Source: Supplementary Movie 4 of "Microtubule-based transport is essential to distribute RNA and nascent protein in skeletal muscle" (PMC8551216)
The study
The authors ask how RNAs are distributed in skeletal muscle cells, which are long and have many nuclei, using fixed mouse muscle fibres, live cultured myotubes and simulation.

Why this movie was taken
Fixed samples cannot show motion, so single RNAs were filmed in live myotubes differentiated from the mouse line C2C12. Cells carry an inducible reporter, the Kdm5b coding sequence with 45 MS2 hairpins, and an MS2 coat protein-HaloTag fusion stained with JF646, which labels the RNA. No drug that disrupts the cytoskeleton is described for this movie. Widefield fluorescence, 100x objective, single channel; the grey scale appears inverted (labelled spots dark). The file shows five myotubes, apparently one after another, long axis horizontal. Top: images. Bottom: same images with RNA trajectories overlaid; the meaning of the track colours is not stated. Imaging was continuous for 30 s to 2 min per cell, exposures 100-500 ms. The printed clock appears to be min:s and probably restarts for each cell. Scale bars 2 µm.

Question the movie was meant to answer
How do individual reporter RNA particles behave over time in live myotubes, and do they all behave alike?

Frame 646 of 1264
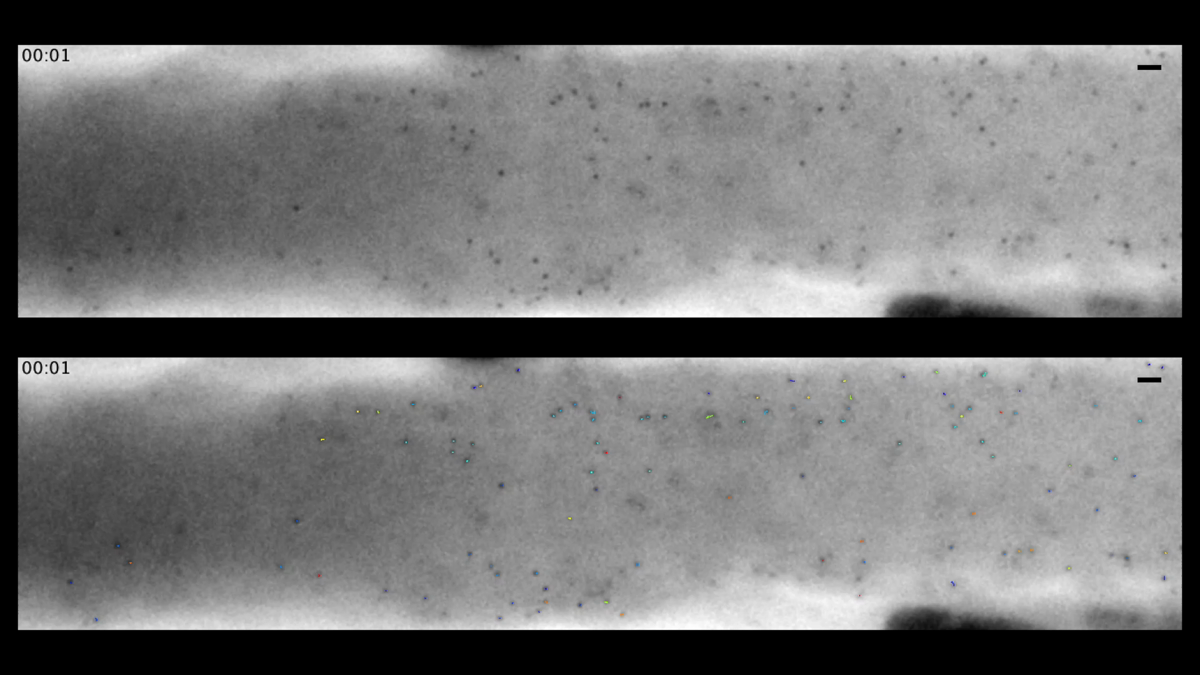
This myotube is a syncytium: C2C12 myoblasts fused into one long cell whose many nuclei share a cytoplasm that, in muscle generally, fills with myofibrils and lengthwise microtubules. Each nucleus exports mRNA into that shared space, and molecules must then spread by diffusion, by motor transport, or by both. Diffusion alone becomes slow over tens of micrometres and slower still for large ribonucleoprotein particles in a crowded interior. Here the reporter mRNA carries 45 MS2 hairpins, which gather enough JF646-stained coat protein to make a single RNA visible, while unbound coat protein probably supplies much of the diffuse haze. The test is whether individual particles jiggle, stay confined or run in a directed way, and whether they all do the same.

At one second on the clock, the myotube already holds scores of discrete RNAs, mostly single and dispersed along nearly 100 µm of cell, with many toward both lateral margins. Reporter expression and export are therefore probably well under way. Fewer RNAs stand out at the darker end, where thicker cytoplasm or an out-of-focus nucleus rich in coat protein could hide them. Tracks are still mere dots or tiny squiggles, too short to separate anchored from mobile particles.

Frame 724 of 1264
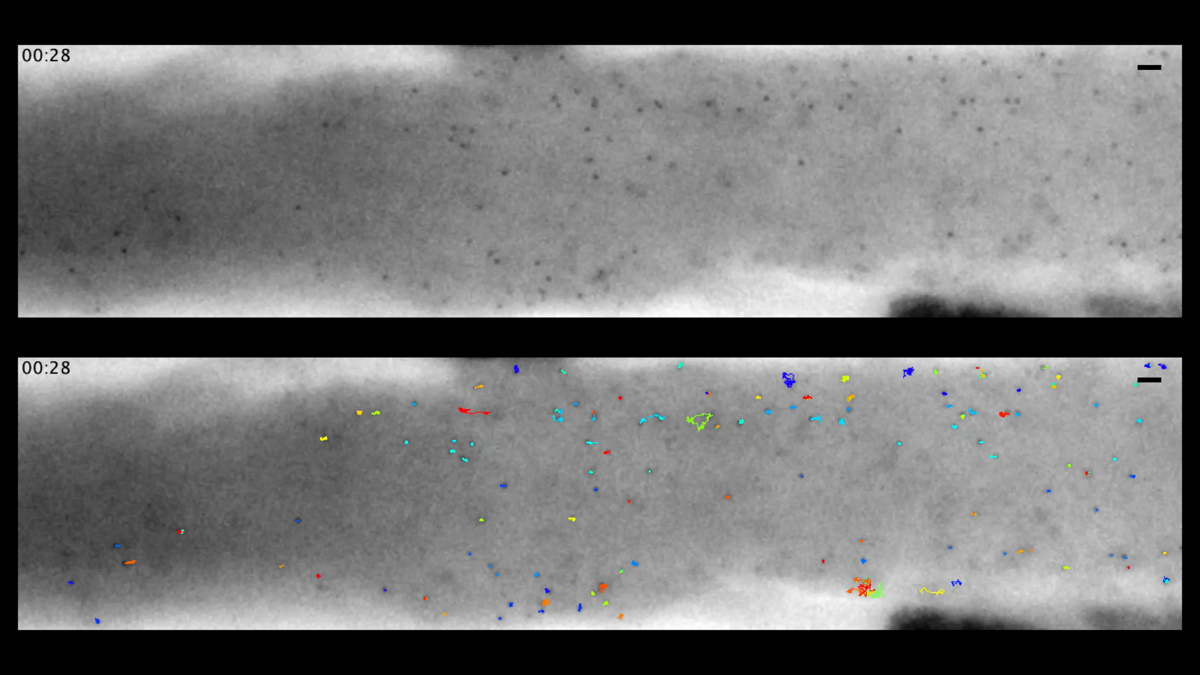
Most reporter RNAs stay almost where they were: over 27 seconds their tracks remain knots about half a micrometre across, and many particles keep their positions relative to one another. Such tight confinement suggests tethering or caging, probably by cytoskeleton, developing myofibrils, membranes or ribosome-laden neighbours, though the movie cannot say which.

A minority behave differently. A few RNAs near the lateral margins wander about 2 µm, some looping back over the same ground, as expected for diffusion within a local pocket. Others, including one near the upper margin and a late one near the lower, trace paths drawn out along the cell's long axis. These could be short motor-driven runs or diffusion channelled between lengthwise filaments. The densest tangle, at the lower margin, already spread over a micrometre or more by five seconds; overlapping particles or mislinked tracks may inflate it.

The particles are therefore not all alike, but little net RNA spread occurs on this timescale.

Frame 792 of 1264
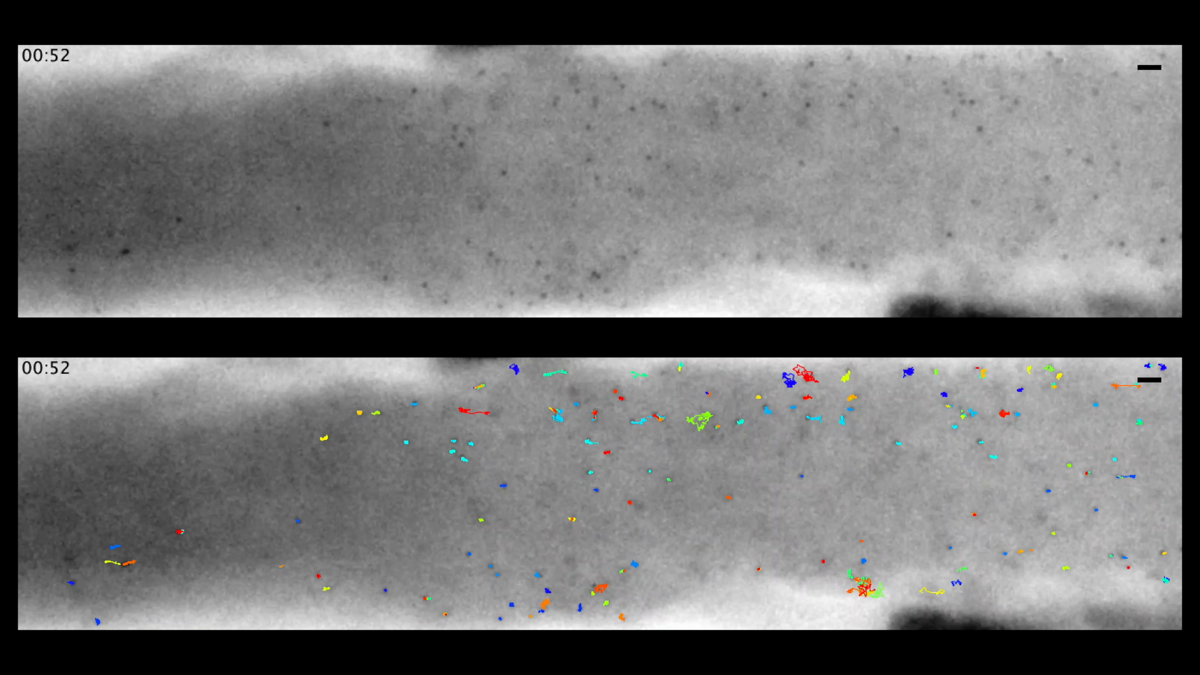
Confinement still dominates: 52 seconds in, most reporter RNAs remain in knots about half a micrometre across, but for some the restraint is now broken. One RNA at the end opposite the darker one stayed put for about 35 s, then shifted about 1.5 µm along the cell's axis within roughly 6 s and settled again. A change of state, such as tether release, cage escape or brief motor engagement, explains that better than a fixed immobile class. The looping RNA near the upper margin has filled in its earlier outline without leaving a patch about 2 µm wide, as expected for diffusion inside a local pocket, and another tangle built up beside that margin from about 36 s.

Another RNA near the upper margin ran nearly 2 µm lengthwise within about 4 s, then stayed visible and jittering where it stopped, so the run truly ended. That pace, about half a micrometre per second, suits a short motor-driven run, probably on lengthwise microtubules. Near the darker end, one RNA advanced at about 0.1 µm per second towards another on the same lengthwise line until their signals touched at about 48 s. Such excursions remain rare and only micrometres long, hardly redistributing the population.

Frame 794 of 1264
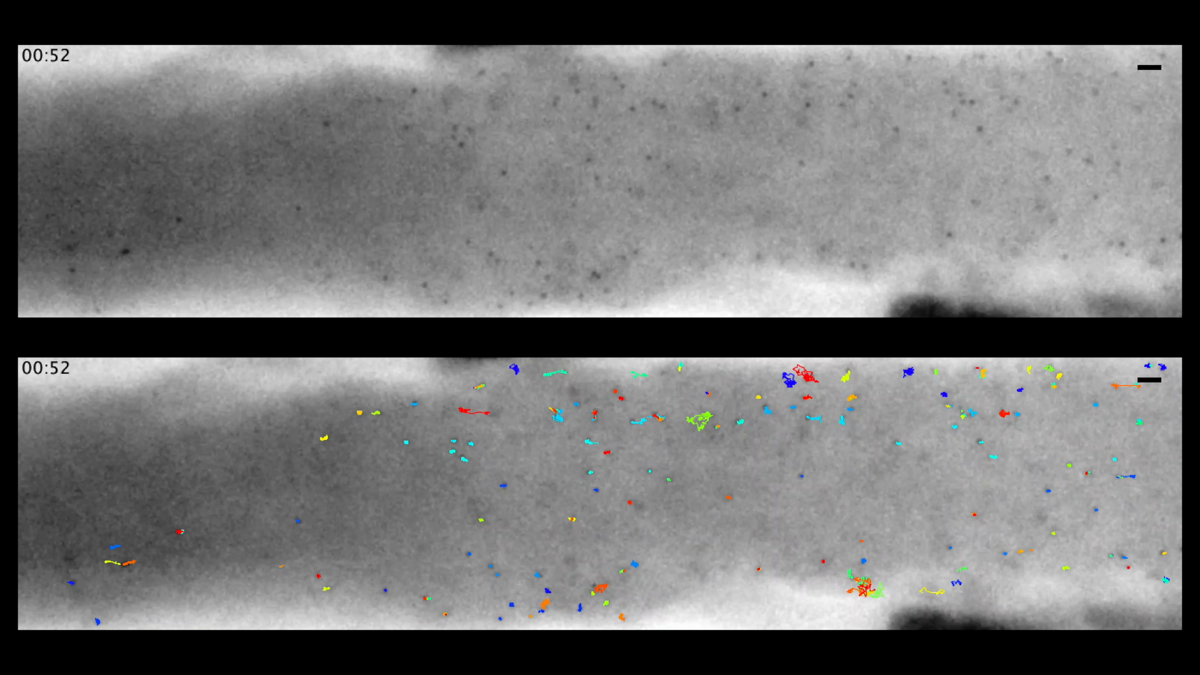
The reporter RNAs show no detectable displacement here, and no track grows. The clock still reads 52 seconds, and even the fine grain of the cytoplasmic haze looks unchanged, so this may be a repeated image. This interval therefore adds nothing to the case for tethering or caging, which rests on the preceding 52 seconds.

The drawn-out, darker signal near the lower margin of the darker end is the state to note: it is two reporter RNAs lying so close that they no longer separate. Each was visible on its own until a few seconds ago, and their two tracks, together about 2.5 µm long, meet end to end along the cell's axis. A shared lengthwise path, probably a microtubule or a channel between filaments, would bring two RNAs together in this way. Whether they have joined into one particle or merely sit side by side below the resolution of the microscope cannot be told.

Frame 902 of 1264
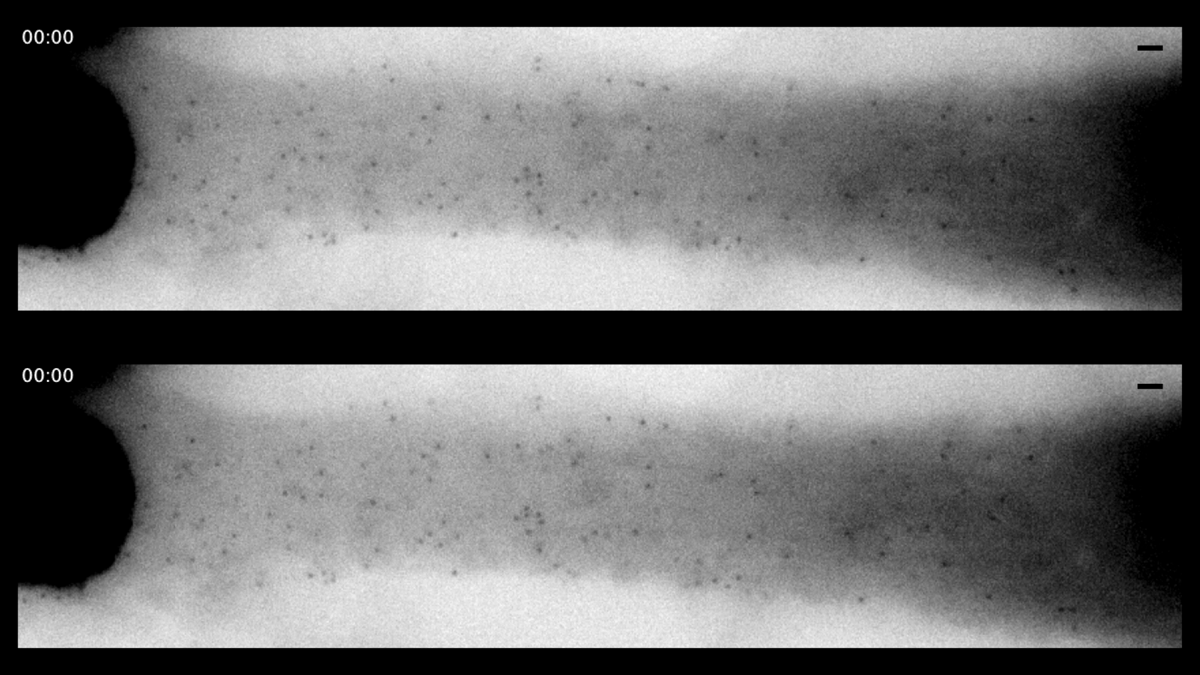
A title announces myotube 4 and its clock starts at zero, so the cell just left was the third and the contrast with it is between individuals, not a response over time. This syncytium also begins with its reporter RNAs already dispersed: roughly a hundred mostly single particles lie along some 90 µm of cytoplasm, in the core as well as near the margins, so the margin bias noted in the previous cell is weaker here.

A sharply rounded, intensely labelled body at one end is probably a nucleus loaded with coat protein, because myotubes that make the coat protein without the reporter show the same rounded bodies; the diffuse dark end opposite may be another, out of focus. If these are nuclei, the RNAs do not visibly pile up beside them, suggesting that exported molecules had spread well beyond their source before filming, though glare could hide the closest ones. No tracks are drawn yet, so confinement, wandering and lengthwise runs remain untested in this cell.

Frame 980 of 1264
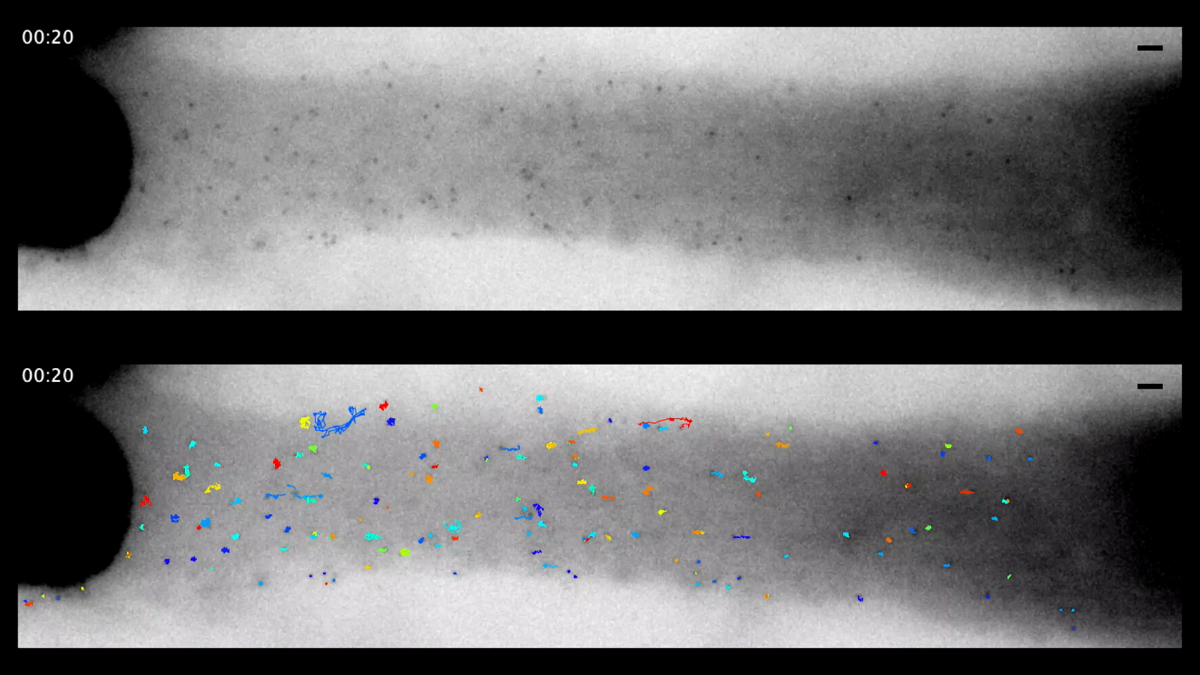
Confinement holds in the fourth myotube too: after 20 s most reporter RNAs have traced only compact knots about half a micrometre across, both in the core and near the margins. Restraint is therefore not peculiar to the previous cell.

The mobile minority is more revealing here. Near the upper margin, one RNA had apparently covered about 4 µm toward the rounded end by 7 s; it lingered there, then returned along much the same curved path from about 14 s. Another marginal RNA moved over 2 µm lengthwise in the first 4 s, and its track later reached about 4 µm and began to double back. Retracing suggests a persistent path, perhaps microtubules carrying motors of opposite polarity, or a narrow channel in which the RNA diffuses both ways; mislinked neighbours could mimic some of this. In the core, two separate RNAs drew lengthwise tracks lying almost end to end, and one of them moved about 2 µm from 10 to 17 s straight past a third that stayed put. Elongated movement is therefore not exclusive to the margins, and neighbours in the same cytoplasm are not equally restrained.

Because the marginal RNAs reverse, a long path yields little net spread.

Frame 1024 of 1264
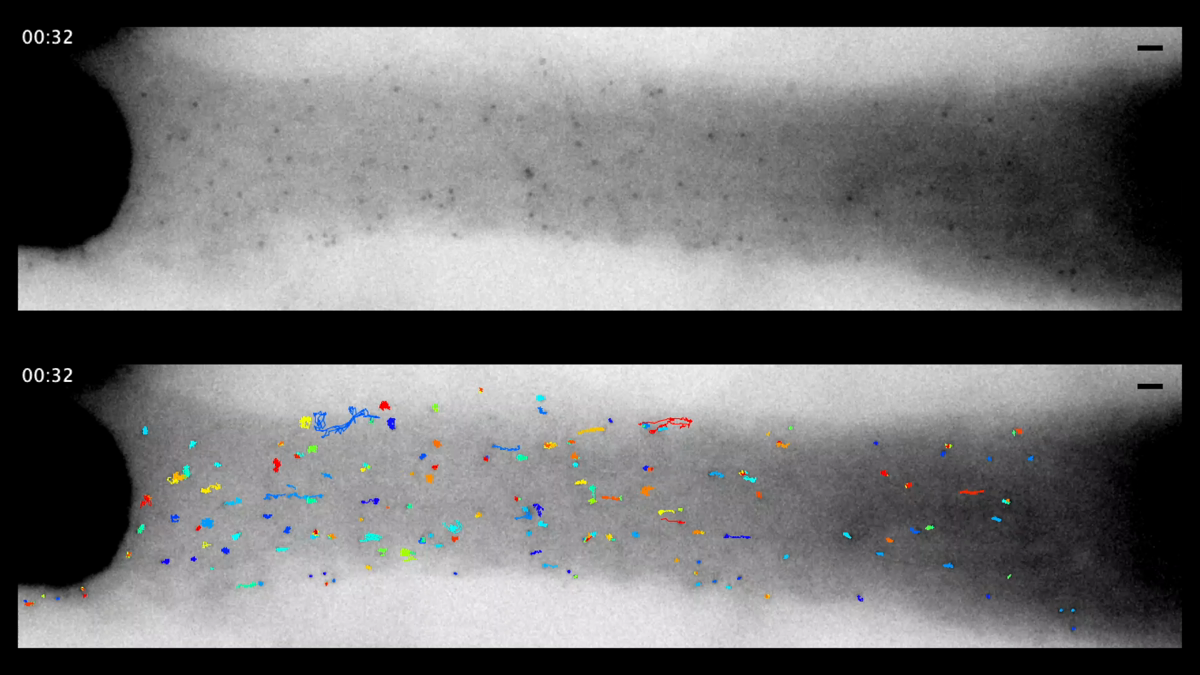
Restraint in the fourth myotube is not always permanent. One reporter RNA in the core had stayed in a compact knot for about 24 s, then shifted more than a micrometre along the cell's axis by 27 s. Another, nearer mid-cell, had been knotted for the 13 s it was tracked before drawing out a track of more than a micrometre from about 20 s. Tether release, escape from a cage or brief motor engagement could each explain this, as could a link to a neighbouring RNA.

The retracing RNA at the upper margin overshot its earlier range by about 1 µm by 23 s, then its path stopped growing. The second marginal RNA now appears to run back most of its 4 µm outward path by about 29 s, though a close neighbour there could have been mislinked. The two core RNAs remain two particles: their tracks now nearly touch because the one behind has edged a further half micrometre or so towards the one ahead. New lengthwise tracks also appeared in the core and along the lower margin, implying aligned paths throughout the cytoplasm, whether microtubules or channels between filaments. Most RNAs nevertheless remain confined at 32 s.

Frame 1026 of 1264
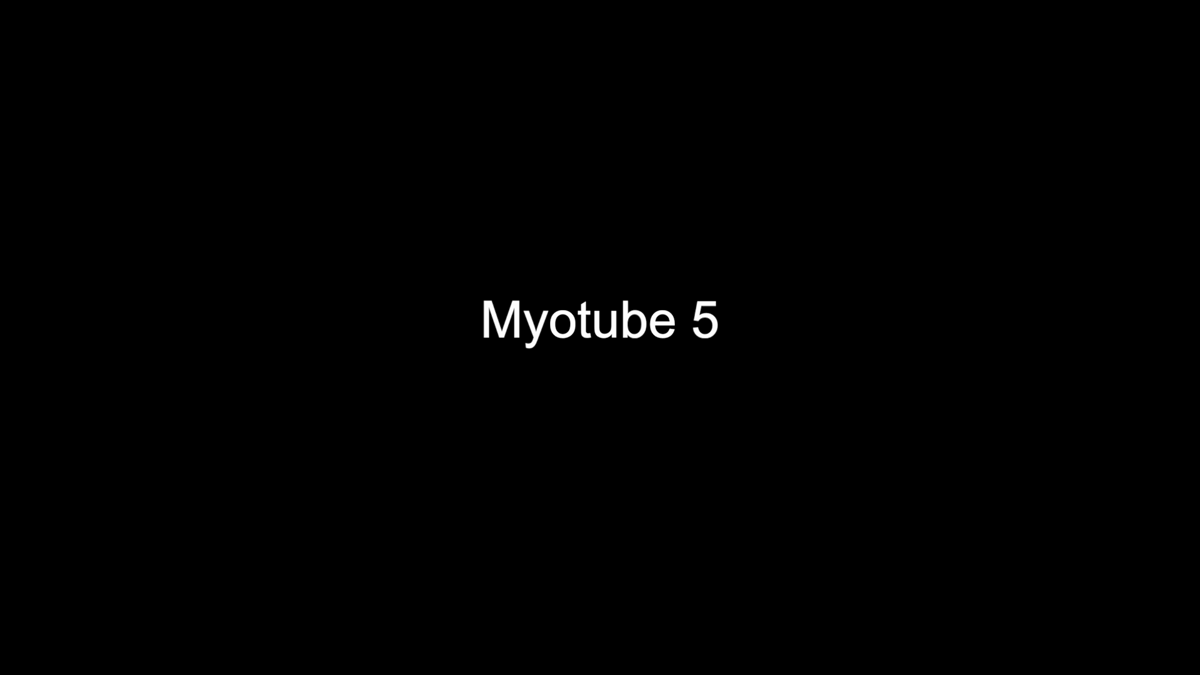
No cell is in view, only a title announcing myotube 5, so the RNAs' disappearance reflects the end of one recording and not decay or dispersal. The next syncytium will be a separate cell, not a later state of the fourth.

The finished recording, last seen at 32 s, sets limits on what it can say. RNAs still in compact knots were held for at least as long as they were tracked, but their full dwell times are unknown. Because a few knotted RNAs later moved lengthwise, some of the others might also have moved given minutes, so the confined and mobile RNAs may be one population switching states and not two fixed classes. The fifth myotube can test whether confinement again dominates and whether rare lengthwise, reversing excursions recur.

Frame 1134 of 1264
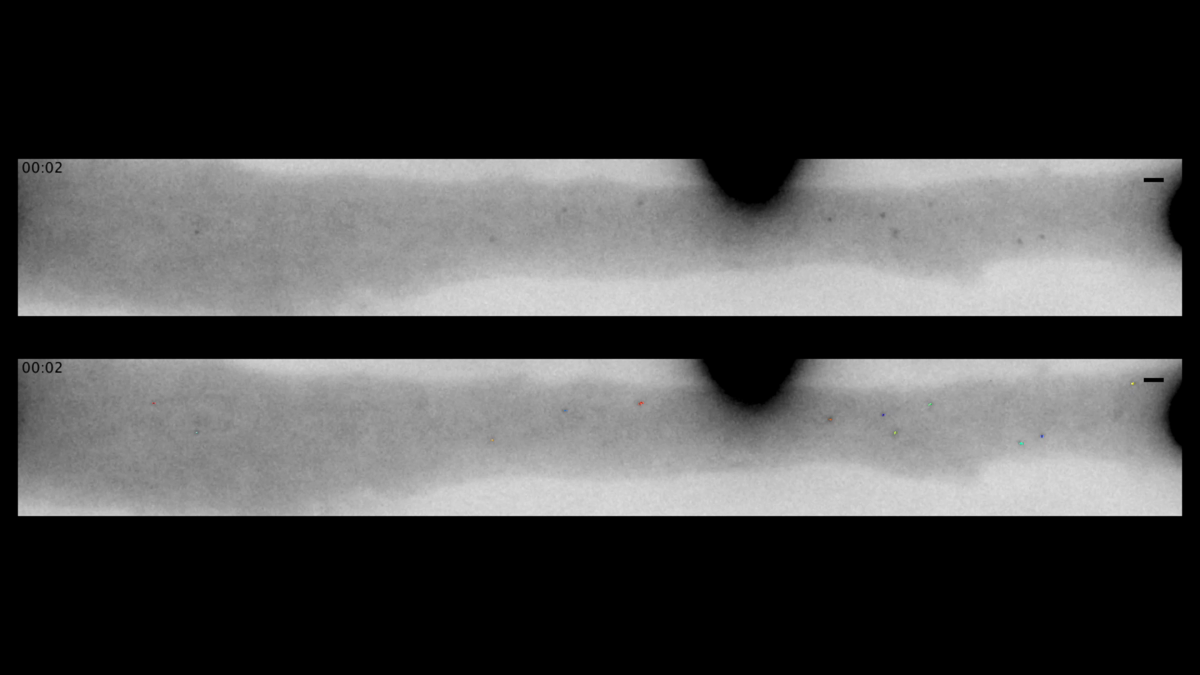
The fifth myotube holds far fewer visible reporter RNAs, only about a dozen along more than 110 µm, against roughly a hundred in the fourth. The cytoplasmic haze shows that coat protein is present, so this cell has probably made or exported less reporter RNA, perhaps through weaker or later induction; RNAs outside the focal plane would also be missed.

Two intensely labelled bodies, one at the upper margin and one at the end of the view, could be coat-protein-loaded nuclei or parts of bright neighbouring cells. More than half of the RNAs lie in the stretch between them, but a few sit on the far side of the marginal body, mostly within about 25 µm and one faint signal about 55 µm away. Even a small RNA pool can therefore be widely dispersed, although more than one nucleus may supply it.

At two seconds the tracks are only dots or short squiggles, too brief to establish confinement. With neighbours this sparse, however, any long excursion here would be harder to dismiss as mislinking.

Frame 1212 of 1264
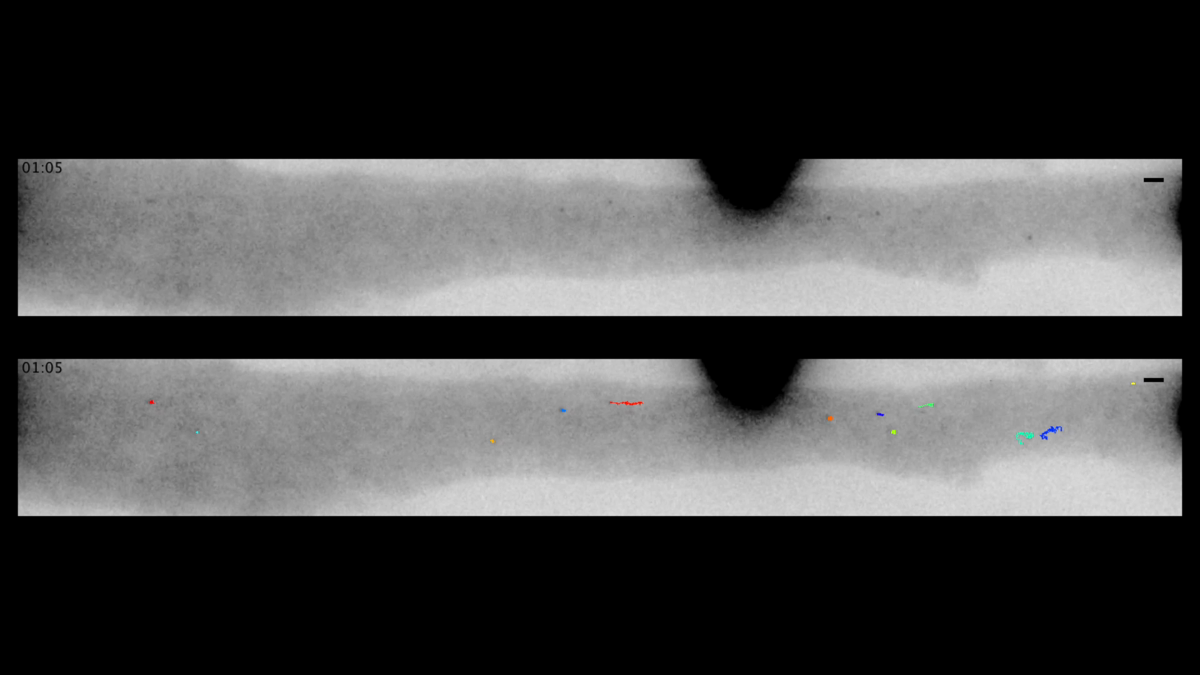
Confinement dominates in this sparse myotube too: by 65 s, about eight of the dozen or so tracked RNAs have stayed within roughly half a micrometre, for up to about a minute. Crowding by other reporter RNAs therefore cannot explain the restraint; tethers or cages in the surrounding cytoplasm remain likelier.

The mobile minority recurs. One isolated RNA moved about 3 µm lengthwise away from the marginal body, and it stays visible throughout, so this is not mislinking. It went nearly half that distance by 34 s, slowed, then from about 55 s advanced at about 0.1 µm per second, never slipping back more than about 0.2 µm. Such one-way progress, averaging 0.05 µm per second, is hard to obtain from unbiased diffusion along a channel and suits slow directed transport with pauses, though no motor is seen. Another RNA stayed knotted until about 30 s, then drifted nearly 2 µm toward the end body, supporting switching between states. Its neighbour first moved crosswise by 12 s, then lengthwise, so aligned travel is not obligatory. Several RNA signals faded, probably through bleaching or leaving focus, so halted tracks need not mean arrest.

